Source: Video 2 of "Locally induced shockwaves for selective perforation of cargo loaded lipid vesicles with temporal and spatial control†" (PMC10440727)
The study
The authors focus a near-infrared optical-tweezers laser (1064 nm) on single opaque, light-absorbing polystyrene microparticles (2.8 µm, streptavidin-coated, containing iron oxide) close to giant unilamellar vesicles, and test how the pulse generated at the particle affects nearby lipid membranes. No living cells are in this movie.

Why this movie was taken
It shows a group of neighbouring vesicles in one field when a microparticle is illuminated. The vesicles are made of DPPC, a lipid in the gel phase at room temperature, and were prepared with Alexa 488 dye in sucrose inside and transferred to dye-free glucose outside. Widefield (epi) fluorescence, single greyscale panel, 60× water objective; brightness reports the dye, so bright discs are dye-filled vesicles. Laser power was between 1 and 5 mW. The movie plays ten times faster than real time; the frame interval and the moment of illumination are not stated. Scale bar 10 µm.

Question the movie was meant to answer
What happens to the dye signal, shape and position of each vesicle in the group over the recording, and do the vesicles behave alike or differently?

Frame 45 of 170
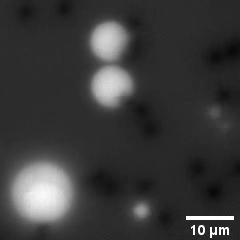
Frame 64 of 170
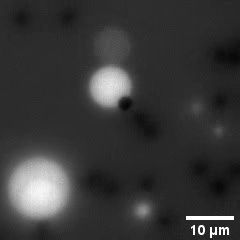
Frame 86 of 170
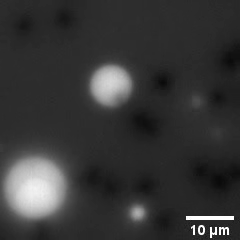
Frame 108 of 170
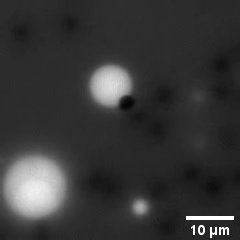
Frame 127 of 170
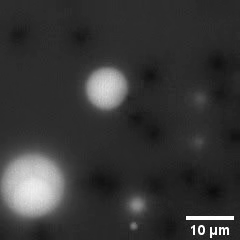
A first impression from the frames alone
A bead at the vesicle's rim repeatedly sharpens, disappears and is replaced by a sharp bead, like a launch-and-return cycle. Seen: a rim bead sharpens by frame 49, is absent at 54 and sharp at 58. It blurs by 68-73, is sharp at 97, lost at 98, and sharp again at 107-108. It fades at 112, is sharp at 116, lost at 117-118, and a sharp bead is back at the rim at 136-141 before blurring. Several losses take one frame and coincide with vesicle jolts, while returns and fadings are gradual. Established: absorbing beads in an optical trap can be drawn toward the focus, heat the water into a vapour bubble, be thrown out and fall back in. Inference: the movie may show repeated trap-heat-eject cycles rather than one pulse, giving several unsuccessful trials on the same gel vesicle. Identity of the bead across gaps is not proven.

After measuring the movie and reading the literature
Bead beside a vesicle vanishes and returns repeatedly
In one movie, a dark bead at the edge of one dye-filled vesicle vanished within a single frame three times, a bead came back to the same edge each time and sank, and the vesicle kept its dye throughout.

What cannot be tested comes first: there is no laser log, no bright-field channel and no height signal. The sample is one vesicle in one movie with three cycles.

The upper vesicle of a pair empties from frame 60 (tau 4.0 frames); this is the event the paper shows. The finding concerns the lower, surviving vesicle. A bead at its rim disappears within one frame at 51, 98 and 118, the three largest one-frame changes of the rim signal, and the shading it casts on the disc clears in the same frame. Resting beads and the large vesicle show no matching change, so refocusing is excluded.

Measured against bead-free images of the same vesicle, the path is asymmetric. In the two rises that start under the vesicle, the shadow moves outward from 3.3 to 4.6-4.9 µm and is then lost. In all three returns it appears directly at the rim, 4.6-4.9 µm out, and in two of three it then slides inward to 3.2 µm; the remaining sink is reversed in mid-course and ends in the third loss. Dark periods are 1-3 frames before loss and 8-11 after return. Two isolated beads falling through focus take 10 frames at a stricter threshold, against 5-8 for the rim: similar, not identical.

The supplement supplies the simplest cause: beads are drawn to the focus and pushed up by light from below, and unbound ones leave the focus too fast for a shockwave. Lifting, loss from focus and settling would then explain the cycle, and the missing shock would explain why none of the three losses caused leakage. Independent work also finds such beads hard to hold in a Gaussian trap. I give this 65%; laser timing, upward direction and unbound state are inferred.

Several measurements limit or oppose readings. Only one of three losses has a clear jolt (1.25 µm at 98); the largest jolt, at 128, has no bead visible at the rim. Returns fall 0.18, 1.65 and 2.39 µm from the loss site, so a bead bound to a rotating vesicle remains possible (20%). Failed shocks remain possible (10%). No vapour bubble is seen. The nearest resting beads did not supply the returns, but other beads fall through the field, so identity is open.

None of the other three movies shows the cycle, and none is a matched test. Fig. 3a shows the bead without comment and marks one illumination elsewhere. This is a real but largely ordinary tweezers effect. It suggests, without proving, that the recording contains more laser exposures than the figure marks.

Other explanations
Probabilities for the mechanism: main 65%, A 20%, B 10%, C 5%.
A. Membrane-bound bead carried round a rotating vesicle, under to rim to top and back. For: 3 of 3 returns to the same rim sector, following the vesicle after it moved 3 µm; biotin lipid and streptavidin beads were used. Against: losses in one frame; return offsets of 1.65 and 2.39 µm; the supplement says bound beads stay in focus long enough to trigger the shock, yet 0 of 3 leaked. Vesicle rotation was not measurable (no surface mark).
B. Photo-acoustic shock ejections that failed to porate. For: one-frame loss, 1.25 µm jolt at 98. Against: clear jolt in only 1 of 3, leak in 0 of 3. The paper gives no failure rate, so this stays open.
C. Anything else: heat-and-vapour-bubble cycle (no bubble seen, 0 of 3; paper reports bubbles above 5 mW, this movie 1-5 mW), refocusing, stage drift or compression (controls negative; the shared field shift at 154-156 is after the finding).
Separate question, identity: at least one return by a different bead, about 25%. Other beads do fall through the field.

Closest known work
Nearest: PMC10440727, the source (opened). Same beads, laser and vesicles; gives attraction, vertical expulsion, blurring and absence of a shock for unbound particles. What is left as new: only that this happened three times at one vesicle, with a bead returning to the rim each time.
PMC6481052 (opened at passages): 2.8 µm superparamagnetic beads are hard to hold in a Gaussian trap because absorption pushes them from the focus. Same cause; no vesicles, no cycles in the passages read.
PMC7058623 (not opened, abstract only): heating pulls light-absorbing particles against the beam; different mechanism.
Searches for heat-eject-return cycles and for beads carried round vesicles (27, 32) found no closer open paper. A tweezers 'steam engine' recalled from memory was not found and is not used as evidence.

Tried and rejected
First segmentation failed while the vesicles touched; replaced by a radial edge fit. Shadow distances in a check were contaminated by neighbouring beads, so they were remeasured against bead-free references; this kept the path claim and sharpened the sink endpoint to 3.2 µm. Rejected: global refocus (11, 21); a jolt with every loss (34); supply by the two nearest resting beads (38); dye loss after each event (28). The earlier draft said contact beads 'usually' porate; the paper gives no rate, so this was removed. Frame interval is only roughly 0.25 s, matched by eye to Fig. 3a; no speeds are claimed.

